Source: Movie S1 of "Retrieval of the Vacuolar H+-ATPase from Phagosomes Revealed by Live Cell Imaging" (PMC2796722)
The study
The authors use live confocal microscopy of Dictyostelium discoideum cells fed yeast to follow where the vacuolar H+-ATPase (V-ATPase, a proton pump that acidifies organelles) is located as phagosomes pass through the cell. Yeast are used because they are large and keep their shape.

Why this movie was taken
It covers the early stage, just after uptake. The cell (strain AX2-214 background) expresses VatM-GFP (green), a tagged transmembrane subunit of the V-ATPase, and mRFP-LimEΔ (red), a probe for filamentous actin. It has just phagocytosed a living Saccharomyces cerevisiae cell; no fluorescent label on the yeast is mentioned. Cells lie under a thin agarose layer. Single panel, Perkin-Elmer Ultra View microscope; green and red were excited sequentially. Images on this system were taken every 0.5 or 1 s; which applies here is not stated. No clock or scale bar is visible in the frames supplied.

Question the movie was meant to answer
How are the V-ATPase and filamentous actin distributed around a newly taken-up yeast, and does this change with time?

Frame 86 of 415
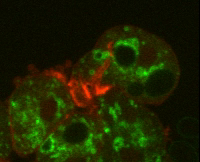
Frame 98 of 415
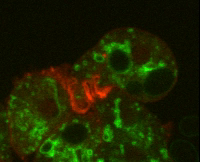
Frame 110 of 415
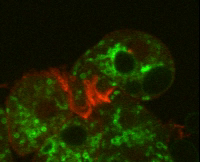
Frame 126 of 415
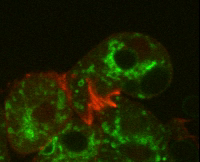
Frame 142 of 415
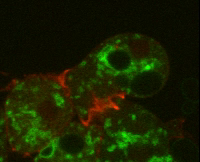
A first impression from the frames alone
The pump-rich pole travels about half-way round the phagosome, then appears to lock to the cell's internal frame. Seen: the VatM cap starts on the outer side (86-98), moves past the contact-facing side (110-158) and reaches the base (179-203). The line from the yeast to the large vacuole turns much less between 86 and 203. After about 203 the basal mesh and the large vacuole turn together. A LimE spot also moves the same way (95-142). Inference: the phagosome may roll with attached membranes, perhaps by uneven motor pulling, until a stable attachment forms. The alternative is that the cap dissolves on one side and rebuilds on the other. Rolling would spread pump around the surface without lateral diffusion, which could explain how a one-sided cap becomes a full rim.

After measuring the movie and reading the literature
A swallowed yeast may roll, carrying vesicles
In one filmed amoeba, a one-sided clump of acid-pump vesicles circled about half-way round a newly swallowed yeast, and for about 70 frames a small bump in the yeast's dark outline turned by nearly the same angle, which suggests, but does not prove, that the yeast rolled and carried the clump.

A Dictyostelium cell has just swallowed a yeast. Once the actin coat is lost, vesicles rich in the proton pump gather on one side of the new phagosome. The first reader saw this side travel half-way round the yeast and suggested rolling, followed by a lock to the cell's interior.

What limits the answer comes first. This is one phagosome in one plane, the yeast wall carries no mark, and microtubules are not labelled. None of three other movies shows a cap carried round, and the green texture inside the yeast does not favour rotation.

The travel itself is real. The pole moves from 82 deg at frame 86 to 257 deg at frame 179, far more than nucleus or vacuole. Does the yeast turn too? Its dark outline carries a small bump. Between frames 104 and 180 the bump turns 132 deg and the cap 145, while vacuole and nucleus turn about 12 and 6 deg net. Cap and bump keep a roughly steady spacing only from about frame 110. The vesicle shell is steadiest in the bump's frame (0.93 against 0.71-0.78), although on the thin rim after frame 118 the advantage almost vanishes (0.83 against 0.81). A perfect circle painted with the measured brightness does not produce the bump. Rolling with the vesicles attached is the likeliest account, at about 60%. A membrane pocket dragged by a sliding cap is the main rival.

Three parts of the first reading fail. From 78 to 102 bump and cap move in opposite senses, so the early shift is not rolling. The lock is not shown: in 180-250 all frames of reference fit alike, and the bump then swings 54 deg forward and 42 back. The LimE mark is two spots; the second starts at the cap's trailing edge, outruns the bump, then stalls. What drives the turning is untested.

Nor is rolling shown to spread the pump. A cap that rides with the yeast stays over one face, and rim evenness rises near frame 180 but falls again later.

In Movie S2 a labelled yeast turns about 51 deg against 9 for a free yeast, but its cell contents seem to swing with it. In S6 a budded pair turns, again without removing cell turning. Neither counts as a repeat.

The source paper reports the clustering; I found no rotation in its text or Figure 1. Active phagosome rotation linked to acidification is known in macrophages. What would be new is the vesicle clump riding on the rolling yeast, seen once.

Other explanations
1. The cap slides or rebuilds round a stationary yeast and drags a pocket of phagosome membrane, seen as the bump. About 30%. For: bump and cap stay 20-45 deg apart in 108-180; a fluid pocket would look as dark as yeast; green interior texture does not rotate with it. Against: at frame 78 the bump lay 108 deg from the cap and moved towards it in the opposite sense; the outline outside the cap also fits the rotation.
2. Brightness artefact of outlining beside a bright cap. About 3%. Against: painted-circle control. Red-only outline is not independent.
3. Whole cell or field turning. About 2% for 110-180: nucleus and vacuole net turn is small. It remains a live explanation for S2 and S6.
4. Out-of-plane tilt or focus change. About 5%; one plane cannot exclude it.
Driver, all untested here: uneven microtubule-motor pull; an actin patch pushing the cap's trailing edge (spot present from frame 99, but stalled by 122 while the cap goes on to about 180); passive torque from cytoplasm and cell-shape change. I cannot rank these from the movie.

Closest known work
Nearest: PMC9512794 (opened in passages). In macrophages, phagosomes with anisotropic sensor particles rotate actively; rotation correlates with acidification and lysosome fusion, and nocodazole abolishes acidification. Same: phagosomes rotate during the stage when the proton pump is acquired. Different: 1 um beads, macrophages, no vesicle cap seen riding on the particle in the passages read.
PMC4752818 (passages): dynein is patchy on late and more even on early Dictyostelium phagosomes; a possible source of uneven pull late, less so early. No rotation in the passages read.
PMC13143211 (passages): Rab7/VatM vesicles cluster round Dictyostelium yeast phagosomes before fusing; no rotation or moving pole in the passages read.
PMC3022777 (abstract opening only): uptake of two-lobed particles by Dictyostelium.
PMC5719076 (abstract opening only): dynein matters more for transport of large phagosomes.
Left as new, if correct: a docked V-ATPase vesicle clump that keeps its place on a rolling yeast phagosome.

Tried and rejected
- First painted-circle control did resemble the bump, but its sampling ring lay partly inside the bump; repeated with edge-following sampling.
- Red-only outline as an independent check: rejected, the vesicle cap excludes red cytosol.
- Green-only outline: broke down in part of the roll, about 123-143.
- Interior texture, main movie: green against rotation, red for it; inconclusive. Angular texture tracking does detect turning in labelled yeast in S2.
- Frame-to-frame rim cross-correlation: too noisy.
- Neighbouring yeast outline: followed at 0.98-1.0, but it also wandered by about 50 deg in its moving cell, so it is not a stationary null.
- S2 and S6 as repeats of rolling within the cell: withdrawn, cell turning not removed.
- The 'lock' after 203 and LimE as one riding spot: rejected.

